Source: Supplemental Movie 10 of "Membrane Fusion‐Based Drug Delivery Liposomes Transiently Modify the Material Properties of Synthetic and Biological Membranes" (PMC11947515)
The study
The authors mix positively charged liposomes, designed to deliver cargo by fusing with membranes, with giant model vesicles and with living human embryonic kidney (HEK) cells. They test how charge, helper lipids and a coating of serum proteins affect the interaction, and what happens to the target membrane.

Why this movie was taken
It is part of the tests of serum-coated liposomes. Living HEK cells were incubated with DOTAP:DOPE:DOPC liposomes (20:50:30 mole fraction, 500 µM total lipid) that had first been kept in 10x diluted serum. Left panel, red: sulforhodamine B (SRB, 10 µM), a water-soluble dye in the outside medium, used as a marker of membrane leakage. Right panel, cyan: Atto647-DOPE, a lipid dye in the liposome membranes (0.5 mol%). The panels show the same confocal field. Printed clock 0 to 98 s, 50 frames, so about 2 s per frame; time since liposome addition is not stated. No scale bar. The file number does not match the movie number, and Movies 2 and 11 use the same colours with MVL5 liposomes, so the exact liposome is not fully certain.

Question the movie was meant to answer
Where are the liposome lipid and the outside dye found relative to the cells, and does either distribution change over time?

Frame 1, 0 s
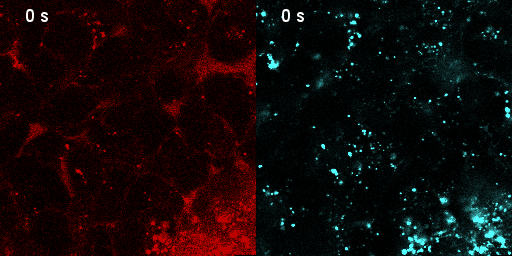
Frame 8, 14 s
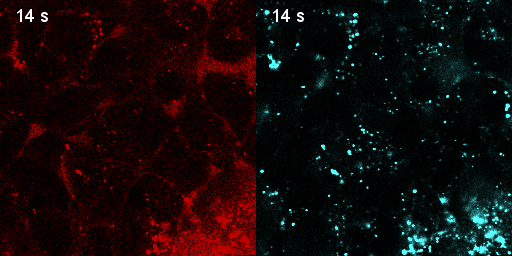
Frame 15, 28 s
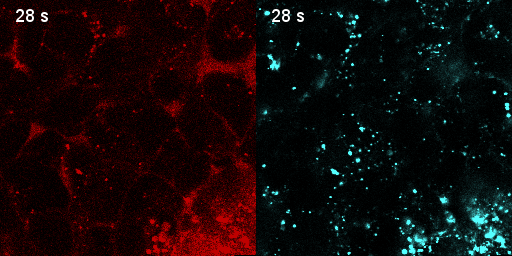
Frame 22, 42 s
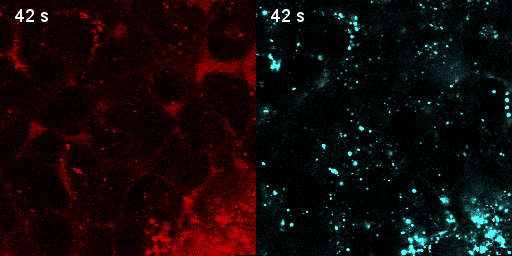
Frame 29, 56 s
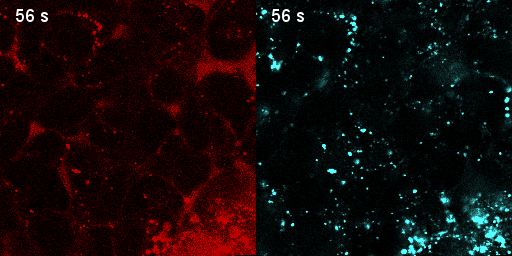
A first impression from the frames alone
The one body that looks leaky is also the one most loaded with liposomes, and it carries diffuse lipid haze. Frames: this body is SRB-rich from the first frame, holds the densest Atto647-DOPE clumps, and shows diffuse lipid signal near its upper right part, while neighbouring cells stay dark with separate puncta. SRB does not clearly rise over 98 s. Knowledge: high local cationic lipid load can damage membranes, and dead cells also bind cationic particles avidly. Inference: either the liposome load permeabilised this cell, or a cell that was already dead collected liposomes and let lipid reach its internal membranes. The causal order is unknown. A medium pocket with aggregates, or out-of-focus glow from the clumps, is also possible.

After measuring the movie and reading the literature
Dye-filled corner: leaky cell or fluid, undecided
One corner of the picture (1 region in 1 movie) is rich in both outside dye and liposome clumps from the first frame and does not change in 98 seconds, but its dye level is close enough to the surrounding fluid that a leaky or dead cell cannot be told from a fluid-filled gap with stuck clumps.

The deciding tests, z-stack, bright field, dead-cell dye and images before liposome addition, do not exist for this movie, so what this corner is stays open. Everything below concerns 1 region in 1 movie.

What is seen is sound. The lower right is rich in sulforhodamine B from the first frame and does not clearly rise: 143.8 early, 147.9 late in the clump-poor core, against about 15 in four dark-cell boxes. It holds 28% of the liposome-lipid signal in 8% of the area and a steady lipid haze above the clumps. There is no drift. The haze is not special: a stronger patch lies elsewhere, and it contains soft blobs like defocused clumps.

Is the dye in a cell? The open pocket of medium reads 114, so the core is 1.27 times medium before correction. Allowing for red that follows lipid gives 0.95 by one method, which is confounded by position, and 1.16-1.18 by slopes measured elsewhere. Medium pockets in Movie 11 mostly vary from 97 to 133 around 110, so none of these values excludes fluid. They do not exclude a dead cell either: bright bodies were 1.7 times medium in Movie 4, without liposomes, and at least 1.9 in Movie 6, but 1.1-1.9 in Movie 11.

Clumps here move less than in other cells (38 against 214 tracks, lower in all three brightness classes). That fits lost transport. Yet 2 of 2 clumps in apparent dye-filled clefts are fairly immobile too, while two right-edge clumps move. Mobility does not decide.

Does load go with leakage? Clear support in 0 of 3 movies judged. In Movie 7, 2 of 2 sampled leaky cells carry less lipid than intact cells in 6 of 6 frames. Movie 6 is mixed: its leaky body is greener than the 95th percentile early (4 of 6 frames), with bleed-through uncontrolled. Movie 11 is mixed (3 of 8 frames). Movies 6 and 7 used uncoated liposomes.

The source paper reports about 5% intrinsically permeable, probably dead cells, and no permeabilisation by serum-coated liposomes. Figure 5I shows an SRB-filled space edged with clumps. The images of Figures S24-S25 could not be opened.

I lean only slightly to a medium-filled space with adherent aggregates (48%) over an already permeable cell (42%); load-caused damage is 8%. Cause and order are untested. The result is ordinary and ambiguous, and nothing new is established.

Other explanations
1) Cell already dead or permeable that collected liposomes (about 42%). For: the paper gives about 5% intrinsically SRB-permeable cells, probably dead; S4 has an SRB-bright body without liposomes (184-185 vs 109-112) and S6 has one at frame 1 (188 vs 100); the S11 bright body is 1.1-1.9x medium over the frames and two boxes sampled, which overlaps this core; low clump mobility fits lost transport. Against: S4 and S6 bodies (1.7x and 1.9x or more) are brighter than this one; 2 of 2 clumps in apparent clefts among dark cells are also fairly immobile (0.65, 0.81), as are some clumps in other cells (0.82-0.88), so immobility is not diagnostic. Two right-edge clumps were mobile (0.09, 0.29), so extracellular-looking clumps are not all stuck.
2) Cell permeabilised by its own load (about 8%). For: the paper reports some cells permeabilised at 500 uM uncoated DOTAP:DOPE. Against: no SRB entry seen in 50 frames; paper reports none with serum-coated liposomes; S7 leaky boxes 3-31 green vs intact median 51-136; the region to the left has dense clumps while a nearby cytoplasm box is dark (R about 14-18; that the clumps belong to that cell is inferred).
3) Haze as lipid in internal membranes (about 15%, separate question). For: falls off more slowly above the clumps than to the left (14.1 vs 3.9 at 14-18 px). Against: soft round blobs like defocused clumps, and a stronger patch elsewhere. Bleaching or deconvolution not possible or not done.
4) Display or splice artefact: under 2%.

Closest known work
Nearest opened: PMC11947515 (source): same cells, dye and liposomes; already reports pre-permeable probably dead cells, permeability at 500 uM without serum, and none with serum. Different: no per-cell load against leakage with serum in the passages read. Left as new: nothing established here.
PMC5855568 (opened by keyword): DOTAP fusogenic liposomes on mammalian cells, toxicity at high dose; no load-leak comparison in those passages.
PMC4650577 (abstract in search only, a check, not opened): cationic carriers including liposomes cause necrosis through Na+/K+-ATPase.
PMC6669649 (abstract only, not opened): conditions affecting fusion of cationic liposomes with cells.
Nonspecific binding of charged particles to dead cells is general knowledge; searches 31, 33, 36 and 37 returned no direct match.

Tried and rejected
'SRB equals medium' as settled: withdrawn, because the zero-cyan extrapolation is confounded by position and the measured slopes leave 1.16-1.18x. 'SRB above medium' as proof of a dead cell: also rejected, since medium pockets in Movie 11 reach 133 of 110. 'Dead bodies are always 1.5-1.9x medium': withdrawn, S11 gave 1.1-1.9x. '0 of 3, against load-leak link' narrowed, since S6 early frames and 3 of 8 S11 frames go the other way. Immobility as proof of death: rejected (2 apparent cleft clumps also immobile). Haze as unique: rejected. S7 leaky cells were 2 fixed boxes, not segmented or tracked; the S7 medium box fluctuated (37-94), probably not all medium. S6 early green in the leaky body (36 vs 6.8) may be SRB bleed-through; it then rose to 80 and ended at 43. Segmenting S7 cells would be the next test; no calls are left.

